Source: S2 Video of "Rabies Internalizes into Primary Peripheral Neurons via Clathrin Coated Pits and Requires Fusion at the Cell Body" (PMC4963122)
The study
The authors grow embryonic rat dorsal root ganglion (DRG) and ventral spinal cord neurons in microfluidic devices in which microchannels (500 µm long, 10 µm wide) separate neurites from cell bodies. Virus is added only on the neurite side. It is a recombinant vesicular stomatitis virus carrying the glycoprotein of rabies strain CVS-11 (rVSV CVS G).

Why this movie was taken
To follow single virus particles live in neurites inside a microchannel; the caption links it to the particles tracked in Fig 7 (DRG neurons). Live spinning disk confocal, one merged panel, 2 s between frames, at about 3 h after inoculation; printed clock (min:s) 00:00 to 05:58. Blue: AF647-labelled virus (CVS). Red: AF594-transferrin (Tfn), an endocytic marker. Green: calcein, filling neurite cytoplasm. The caption omits Tfn, but it is labelled in the frames. In the related S1 Video the cell-body direction is towards the top; orientation is not stated here. No scale bar.

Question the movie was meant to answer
Do virus particles in the neurites move, in what manner and direction, and how does their behaviour relate to that of transferrin?

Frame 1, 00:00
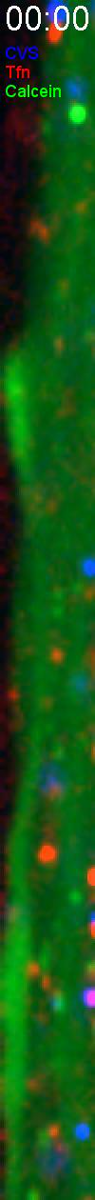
The system is a bundle of living sensory (DRG) axons running along a microchannel, with their cell bodies in a separate compartment. Calcein fills the cytoplasm along the whole segment, so these neurites are intact and metabolically active; the brighter strip along the margin is probably a thicker or better-focused axon. In axons generally, microtubules point their plus ends outward, so dynein carries endosomes toward the soma and kinesins carry cargo away. Transferrin binds its receptor, enters by clathrin-mediated endocytosis and normally passes through early and recycling endosomes, whereas cargo bound for the soma is sorted into long-range carriers.

The virus has a VSV core but bears rabies G, which directs receptor binding and triggers fusion at low pH. Keeping its envelope inside an endosome could let it travel far before fusing. The experiment asks whether particles do move this way, and whether they share transferrin's compartments.

About 3 h after inoculation, virus is already inside the channel: a handful of discrete CVS puncta lie among more numerous transferrin puncta. Most are separate, but one at the bundle's edge carries both signals, and at one end of the segment a CVS and a transferrin spot touch, so either could be a shared endosome or close neighbours. A single frame cannot separate internalised from surface-bound virus, nor moving from stationary.

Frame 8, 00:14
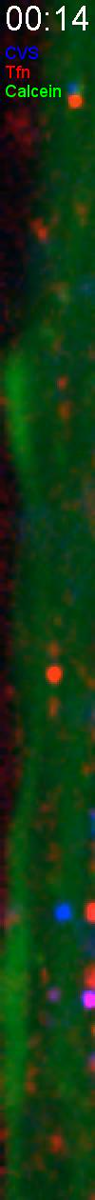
The axons are carrying virus and transferrin cargo along the channel, and nearly every trackable mover heads the same way. That is the end where the related movie places the cell bodies, though orientation is unconfirmed here. One CVS particle advances at varying speed without reversing. Another moves about three times as fast and leaves the field within about 12 s, while two transferrin carriers without obvious virus travel the same way at intermediate or slower speeds. Long, one-way runs parallel to the axons argue against diffusion and suggest internalised particles in endosomes pulled along microtubules, probably by dynein.

The exception is a transferrin spot at the bundle's edge, which seems to back up a short way by 00:14, so transferrin cargo may not all be committed to one direction.

A CVS signal and a transferrin punctum also run as a pair, with virus slightly ahead. Their gap roughly halves as their speed falls by about half, as expected if channels were captured in sequence, so they probably share one carrier. The dual-labelled punctum at the bundle's edge stays put, so co-labelling does not guarantee transport: it may be docked, tethered or still at the surface.

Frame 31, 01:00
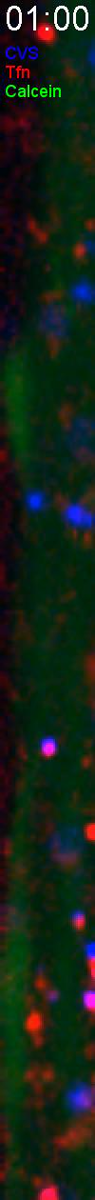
The axons keep feeding virus-bearing cargo along the channel in the same direction, with no clear reversal among the particles that can be followed. A new CVS-transferrin pair enters from the opposite end and runs through the lower third of the segment. Virus leads while it runs, but the two signals coincide when it hesitates at 00:48 and again as it slows at 01:00. This strengthens the case for one endosome carrying both, the gap reflecting sequential capture during fast movement and closing as the carrier slows or pauses.

The quickest mover is a CVS particle without obvious transferrin, which crosses much of the segment between about 00:30 and 00:46 at roughly twice the pair's average speed. Two slower CVS particles farther along also advance, so detectable transferrin is not required for transport; their carriers may have sorted it away or never captured enough label. Conversely, a transferrin carrier without visible virus travels most of the segment, fast at first and then unevenly, showing that the axon moves such endosomes without detectable virus. Varying speed with preserved direction fits dynein-driven runs, though the motor is inferred. The dual-labelled punctum at the bundle's edge remains parked while others pass.

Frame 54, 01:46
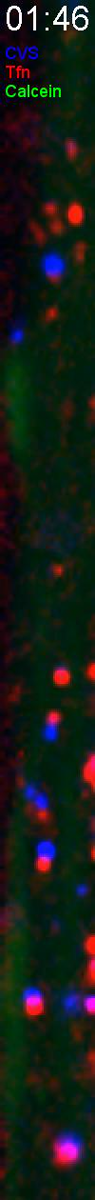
The axons are now delivering a denser stream of virus-bearing endosomes, and many of the newcomers carry both CVS and transferrin. Almost all the trackable movers keep the same direction, so sharing a compartment looks common rather than exceptional; a transferrin carrier at the bundle's edge is an exception, drifting slowly backward after about 01:20.

The pair that closed up by 01:00 advances slightly, then stalls from about 01:10 with its two signals mostly superimposed. At 01:12, 01:22 and 01:46 transferrin briefly leads virus there, which a jittering endosome would show as it slips backward between captures. In the moving pairs virus leads, and in one the gap opens as it speeds up. This contrast supports sequential capture of one moving endosome over a fixed misalignment of the two channels.

A CVS particle with little visible transferrin runs past the stalled endosome without stopping, and a transferrin carrier without obvious virus crosses much of the segment, slowing midway. The stall is therefore local, probably reflecting motor detachment, opposing motors or a tether, not a general transport block. The punctum at the bundle's edge stays parked.

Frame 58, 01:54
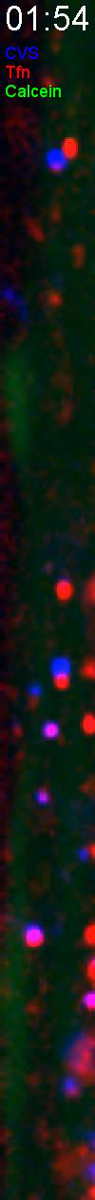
The axons are moving virus-bearing endosomes as individually driven cargo. While most advance in the established direction, the stalled dual-labelled one beside the transport stream jitters without progress: its signals merge, separate again with transferrin ahead, then merge. If virus is captured second, as I inferred from forward runs, one endosome slipping briefly backward would give this reversed order. The shuttling probably reflects opposing motors or a loose tether.

Meanwhile a CVS-transferrin pair, virus leading, runs past it with only gradual slowing, so the track is not blocked. Behind it, another pair's signals fuse as it slows and pauses before a small advance, again as expected for one shared compartment.

Farther along, a CVS particle closes on a transferrin carrier ahead of it. Their shrinking gap shows they began as separate cargo, so proximity alone does not prove sharing. The punctum at the bundle's edge remains parked.

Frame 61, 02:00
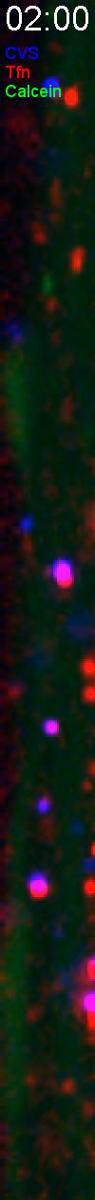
The axons are running neighbouring endosomes at independent speeds, so carriers catch up with and pass one another without changing direction. The CVS particle that was closing on a transferrin carrier draws level and ends slightly ahead as that carrier slows. This confirms separate cargo, probably on parallel tracks.

In mid-segment, a CVS-transferrin pair slows as it reaches another transferrin carrier; at 01:58 they appear as one dual-labelled spot, then virus emerges slightly ahead. This could be crowding at a local obstacle or endosomes touching; overlap cannot establish fusion. A small CVS particle without obvious transferrin runs past, so any obstacle affects only some tracks or carriers.

The pair that had paused farther back restarts: its gap opens with virus leading, then narrows as it slows, again supporting one endosome captured sequentially. The jittering endosome shows transferrin ahead once more, then re-merges without progress, consistent with unresolved motor competition or a tether.

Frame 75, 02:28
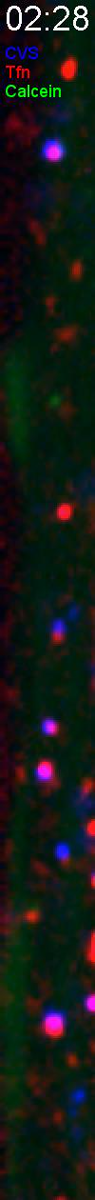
The axons carry a virus-bearing endosome past a transferrin carrier without permanently joining the two. The CVS-transferrin pair that overlapped this carrier in mid-segment pulls ahead by 02:04, keeping its own transferrin and leaving the other carrier behind. They touched or passed side by side, and no fusion is evident. The pair then runs most of the remaining distance at varying speed, while the carrier follows briefly and stalls from about 02:08. The transferrin carrier overtaken by virus near the exit end at 02:00 also slows and parks by about 02:10. This suggests that each endosome's motor engagement or tethering sets its pace.

Farther back, a dual-labelled endosome nearly stops alongside a small CVS particle, slips slightly back around 02:20, then creeps forward. Virus leads at 02:24 but transferrin at 02:28, so brief backward slips between forward steps are possible. A small particle, perhaps the same neighbour, runs from this site past the stationary endosome ahead; transferrin trailing it at 02:28 suggests a dimly labelled shared compartment.

New virus-led pairs enter the same way, and the edge punctum remains parked.

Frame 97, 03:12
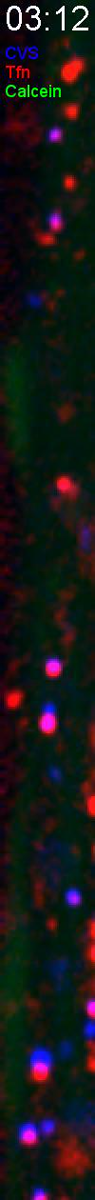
The axons keep sending virus-bearing endosomes one way through a zone where individual carriers stall. In mid-segment, a creeping dual-labelled endosome reaches the site where another has been parked since about 01:10, overlaps it by 02:50 and is clearly ahead by 02:52. It then halts just beyond, while the parked one stays. This is passage, probably on a parallel track, rather than lasting fusion.

A CVS-transferrin pair with a wide virus-led gap crosses nearly half the segment between 02:30 and 02:48 as one of the fastest carriers here, so transferrin-bearing endosomes are not necessarily slow. Farther along, another virus-led pair draws level with the long-stalled transferrin carrier at 02:42 and is past it by 02:44. The carrier itself restarts only at about 03:08, so its pause was reversible.

From the far end, a transferrin-rich pair enters with virus leading, its signals merging during a pause at 02:52 to 02:54 and separating again as it runs. By 03:12 it has probably reached the parked endosome, where virus signal appears just ahead. Such variable but persistent runs fit intermittent engagement of dynein, still inferred. More CVS cargo follows, while the edge punctum remains parked.

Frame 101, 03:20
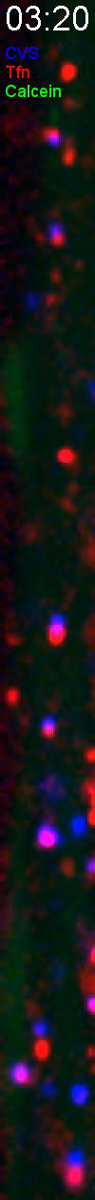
The axons still move virus-bearing endosomes mainly one way, but one now makes a clear reversal. Near the exit end, a CVS-transferrin endosome runs backward until 03:16, pauses, then resumes forward by 03:20. Virus lies behind transferrin during the backward run and ahead during the forward one. That flip is what one carrier captured sequentially should show, and suggests opposing motors, probably kinesin and dynein, act on the same endosome.

In mid-segment, the transferrin-rich pair passes the rear stalled endosome at 03:14 and overlaps the front one at 03:16. Only one virus-led spot then moves on, leaving nothing distinct behind. The stalled endosome may have restarted with it, through contact, tethering or fusion; these cannot be distinguished.

Farther back, a pair runs steadily until its signals merge at 03:20, while a small CVS particle beside it keeps going. Another pair slows and stops as a newcomer overtakes it, so pausing remains carrier-specific.

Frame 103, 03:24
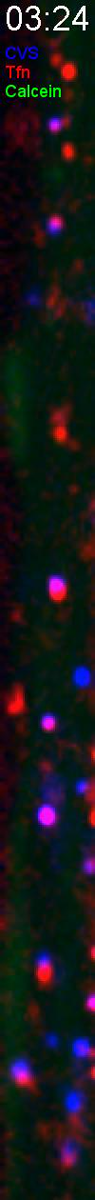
The axons are moving virus cargo at very different speeds side by side, and the fastest runner here has no obvious transferrin. A bright CVS particle leaves from beside the dual-labelled endosome in mid-segment and covers about twice the distance, or more, of the transferrin-bearing pairs. A dimmer virus signal soon sits near its starting place, so this is one particle departing and probably another following, not fading or fusion.

The dual-labelled endosome it leaves behind creeps forward. At 03:22 transferrin briefly leads virus both there and in the faint neighbour ahead, while other pairs stay virus-led. A global colour shift is therefore unlikely; small backward slips from opposing motors are possible.

Near the exit, a virus-led pair advances briefly, then stops with its signals merged, so restarts can be short-lived. The long-stalled transferrin carrier steps forward by 03:24. Farther back, two CVS particles advance and slow nearly in step, perhaps under a shared local influence. The edge punctum remains parked.

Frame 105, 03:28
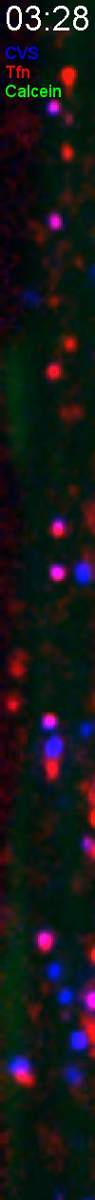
The axons separate cargo that had been travelling together. The single dual-labelled spot in mid-segment resolves by 03:26 into two, each carrying CVS and transferrin: the front one accelerates, with virus leading, while the rear one creeps, and the gap widens by 03:28. If this is the spot that left the stall site after the 03:16 overlap, as its path suggests, my option of lasting fusion now looks less likely. Contact or a temporary tether fits better, though fission of a merged endosome remains possible.

Behind them, the slowly creeping dual-labelled endosome abruptly restarts after 03:26. Its virus and transferrin signals, nearly superimposed at rest, pull apart with virus ahead as it runs, again as expected for one carrier captured sequentially. The sudden onset suggests motor engagement or release of a tether.

The fast CVS particle keeps pace and draws level with the creeping rear endosome, still without obvious transferrin. Farther back, another pair slows and its signals merge. Transferrin carriers without visible virus also advance and spread apart.

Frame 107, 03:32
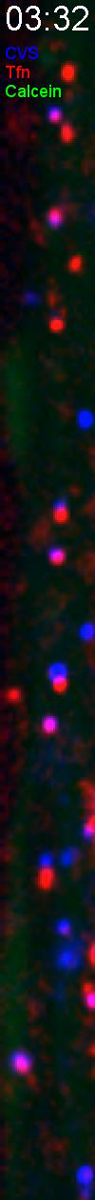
The axons let a fast endosome pass a slow one without joining them, while opposing forces still act on individual carriers. The dual-labelled endosome that restarted after 03:26 runs past the nearly stationary endosome ahead of it by 03:30. It slows by 03:32, and its virus-led gap narrows. The passed endosome stays put, so parallel tracks or separate axons are more likely than a blocked track.

Farther back, the endosome whose signals had merged at 03:28 restarts, and virus pulls farther ahead as it speeds up. The pair behind it stops with its signals merged. Near the exit, a virus-bearing endosome slips backward until 03:30 with virus behind transferrin, then recovers partway by 03:32 as the signals nearly merge. This again fits sequential capture of one carrier and suggests opposing motors, though elastic recoil from a tether remains possible.

The fast CVS particle accelerates past the mid-segment endosomes, still without obvious transferrin, and another CVS particle follows at a steadier pace. The edge punctum remains parked.

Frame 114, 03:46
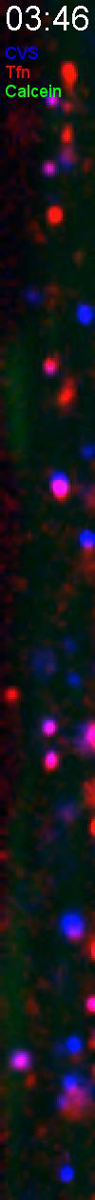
The axons bring two virus-bearing endosomes together in mid-segment and then move them on as one spot. The front endosome pauses and slips slightly back by 03:40 as the rear one catches up. Both then advance with their gap closing, and by 03:46 one bright virus-led spot remains. Fusion is possible, but an earlier merged spot re-separated, so contact or side-by-side travel cannot be excluded.

Near the exit, another dual-labelled endosome backs up between 03:36 and 03:44, virus behind transferrin from 03:38 to 03:42, then jumps forward by 03:46. This repeats the reversal pattern and makes opposing motors more plausible than a one-off recoil.

The fast CVS particle slows sharply after 03:32 and barely advances from 03:38 to 03:44. A CVS particle well behind it shows transferrin trailing from 03:42, and a newcomer from the far end does likewise, so some apparently transferrin-free virus probably sits in dimly labelled shared endosomes. The edge punctum remains parked.

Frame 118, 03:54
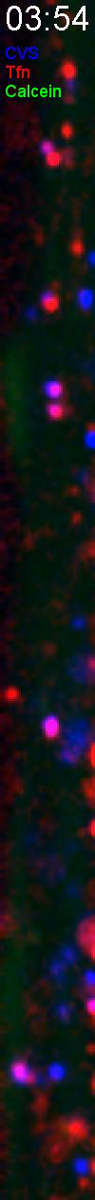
The axons undo one apparent merger while another begins, which argues that these endosomes mostly meet without fusing. The bright mid-segment spot runs forward and stretches, then by 03:52 is two spots, each carrying CVS and transferrin. Their gap persists as both slow, so this is not one carrier captured sequentially; fusion at 03:46 now looks unlikely, though later fission cannot be ruled out. Farther back, a dual-labelled endosome closes on a nearly stationary one until they overlap at 03:54, suggesting a local obstacle or temporary contact.

The dual-labelled endosome ahead of the separated pair sits still until 03:48, then runs off, probably as motors engage. A transferrin carrier without visible virus passes it, and another catches a dual-labelled endosome near the exit; they creep on side by side, another case of proximity without shared origin. The fast CVS particle has nearly stopped, while another CVS particle probably passes it. The edge punctum shifts only slightly and does not join the transport.

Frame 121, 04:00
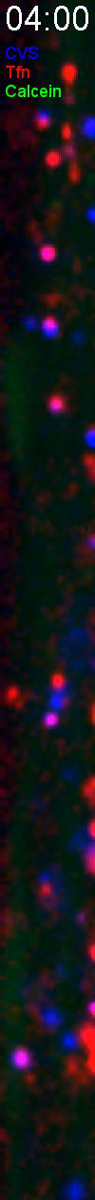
The axons pull apart cargo that had just met, further evidence that contact between these endosomes is usually temporary. Two dual-labelled endosomes that overlapped at 03:54 stretch apart by 03:56 and are distinct by 03:58, the front one ahead and the rear one nearly still. At 04:00 the front one's transferrin leads a virus signal, which could be a backward slip captured sequentially, or another CVS particle arriving.

In mid-segment, the front member of the previously separated pair leaves its partner behind. Virus leads transferrin during its fastest run, at 03:58, and the gap closes as it slows. The endosome ahead of it also runs, then halts by 04:00 with its signals merged, while a nearby CVS particle without clear transferrin passes both at a steadier pace. Restarting thus depends on the individual carrier, probably through motor engagement or tether release.

Near the exit, the transferrin carrier slips back until 03:58 while its dual-labelled companion creeps forward, confirming separate cargo. The dual-labelled edge punctum remains parked.

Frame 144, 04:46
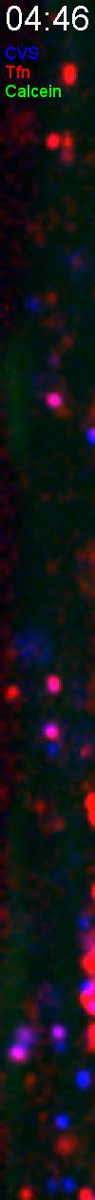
The axons keep most virus cargo moving one way, but one endosome travels steadily backward. A dim dual-labelled spot ahead of the edge punctum starts toward the entry end at about 04:02, draws level with that punctum near 04:36 and is still going at 04:46, at roughly a tenth of the forward running speed. Its signals stay together, and fixed neighbours rule out drift of the whole field. This reversal lasts far longer than the earlier ones, so kinesin probably wins over dynein here, though the motor is not shown. A transferrin carrier at the bundle's edge also creeps backward for much of this time.

Near the exit, two dual-labelled endosomes form one bright spot at 04:06 to 04:08, are two again at 04:10, overlap once more and separate from 04:14, then leave by about 04:34. This again favours contact or side-by-side travel over lasting fusion.

In mid-segment, the ambiguous transferrin-ahead signal from 04:00 is dual-labelled by 04:02, supporting a backward slip over a separate virus arrival. It and its neighbour then stall, as does the endosome farther ahead. Small virus-bearing cargo still appears beyond the two stalled neighbours, so transport is not generally blocked. The long-stalled transferrin carrier near the exit inches forward after 04:30.

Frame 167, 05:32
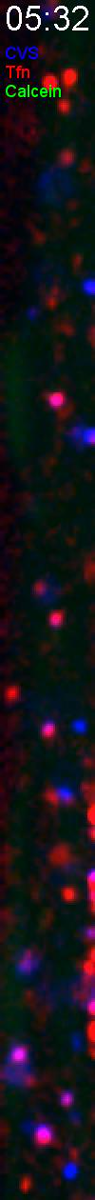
The axons still move virus mainly one way, but more carriers now spend long periods stalled between runs. In mid-segment, the front of the two stalled dual-labelled neighbours waits until about 05:10, runs forward by 05:16, then parks again. Its partner barely moves, so release is carrier-specific, probably through motor engagement or loss of a tether. The dual-labelled endosome farther ahead stays stopped throughout. Meanwhile, CVS particles with little visible transferrin keep appearing beside and beyond them; one near the exit advances from 05:16 to 05:24 and then slows sharply.

A transferrin carrier without visible virus dithers between 05:00 and 05:18, slipping back at first. A brighter one catches up from behind, and a single distinct spot then runs on through the lower third, so stop-and-go motion does not require detectable virus. Near the exit, another creeps forward until 05:08 and stops.

The dim dual-labelled spot travelling backward keeps going past the level of the edge punctum, more slowly after about 05:10. It is distinct from a similar spot that arrives from the entry end and parks ahead of that punctum by 04:56. Reversal can therefore be sustained, though it remains rare. The edge punctum stays parked.

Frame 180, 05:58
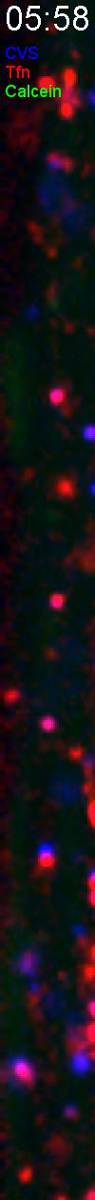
The axons end the movie still running virus-bearing endosomes one way among parked ones. A CVS-transferrin endosome near the entry end stands with its signals merged until about 05:34, then starts after 05:36 with virus leading. It runs past the parked edge punctum, pauses from about 05:46 to 05:52 beside the dim parked spot with its signals nearly superimposed, and runs on as virus pulls ahead. Repeated opening and closing of the gap supports one endosome captured sequentially, probably with dynein engaging intermittently. Early in its run it also passes the other dim dual-labelled spot, which still creeps backward at 05:58 after nearly two minutes. Opposite net directions side by side argue against bulk flow of the cytoplasm.

A CVS particle without clear transferrin at the start passes the mid-segment endosomes and slows sharply after 05:50. Those endosomes stay stalled, apart from one small forward step. A diffuse transferrin signal, probably out of focus, also advances from the entry end, followed by a CVS particle.

Overall, virus moves in persistent, stop-and-go runs, often with transferrin but not always detectably, and rarely backward. Probable soma-directed transport still depends on the unconfirmed orientation, and neither motor identity nor where the virus fuses is shown.

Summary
These living DRG axons carry endosomal cargo along their length, and rabies G-bearing virus uses that traffic. At 00:00 a few CVS puncta lie among more numerous transferrin puncta. From 00:14 most trackable cargo runs one way, toward the end where the related movie places the cell bodies. By 01:46 many carriers hold both labels. Their gap tends to open with virus ahead during runs and close at pauses; across eight pairs it grows with speed, as expected for one endosome captured about half a second apart in the two channels. Carriers pass one another (02:28, 02:52, 03:32), stall and restart, and near the exit some reverse briefly (03:12–03:20, 03:36–03:46). One dim dual-labelled endosome drifts slowly backward from about 04:02 to the end. Apparent mergers usually separate again (03:24–03:28, 03:46–03:54). A dual-labelled endosome occupies one mid-segment site from about 01:10 to 05:58, and stationary transferrin puncta multiply, yet runs continue. Dynein with intermittent opposition from kinesin, plus tethers, would explain this, but neither motor is shown. Calcein falls to roughly half within about 25 s and keeps fading, probably through bleaching; continued transport argues against axon death.

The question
The movie answers partly. Virus clearly moves, in persistent, stop-and-go runs with a strong one-way bias (00:14, 01:54, 03:24–03:28), short reversals (03:20, 03:46) and one sustained slow reversal (04:02–05:58). In other DRG work, rabies virus likewise moved in stop-and-go fashion, with a minority of backward steps (PMC4148448). Many particles start, slow and stop with transferrin, so they probably share endosomes (01:54–02:00, 03:28, 05:32–05:58). Others move without obvious transferrin, including the fastest runners (00:00–00:10, 00:30–00:46), and transferrin carriers also run without visible virus. Some dim transferrin may be missed (03:46). Soma-directed transport is likely but depends on the unconfirmed orientation. Overlap alone does not prove sharing (02:00), and the frames do not directly show internalisation, intact virus envelopes or where fusion occurs.

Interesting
1. Transferrin itself makes long one-way runs, with or without virus. Much transferrin normally recycles locally, so these may be long-range carriers that retain receptor. The motion is clear; carrier identity is uncertain. Test with live Rab5, Rab7 and Rab11 markers, and transferrin without virus.

2. The two fastest clear runners, both early, lack obvious transferrin (00:00–00:10, 00:30–00:46), but a transferrin-bearing pair (02:30–02:48) matches the fast CVS particle of 03:20–03:32. Visible transferrin therefore does not by itself mark slow carriers. Virus with p75NTR travels faster and with fewer backward steps in DRG axons (PMC4148448), so receptor choice may matter more. Confidence is low: few tracks and dim labels. Test with many tracks, simultaneous two-colour capture, and p75NTR or Rab7 labelling.

3. Endosomes repeatedly stall in mid-segment, touch and separate, while others pass, and one dual-labelled endosome goes backward at about a tenth of forward speed. Local obstacles, tethers or motor competition could cause this. The stalls and the reversal are well supported; the cause is not. Stationary transferrin may also accumulate through light damage. Test with microtubule and mitochondria markers, dynein or kinesin inhibition, and lower light dose.

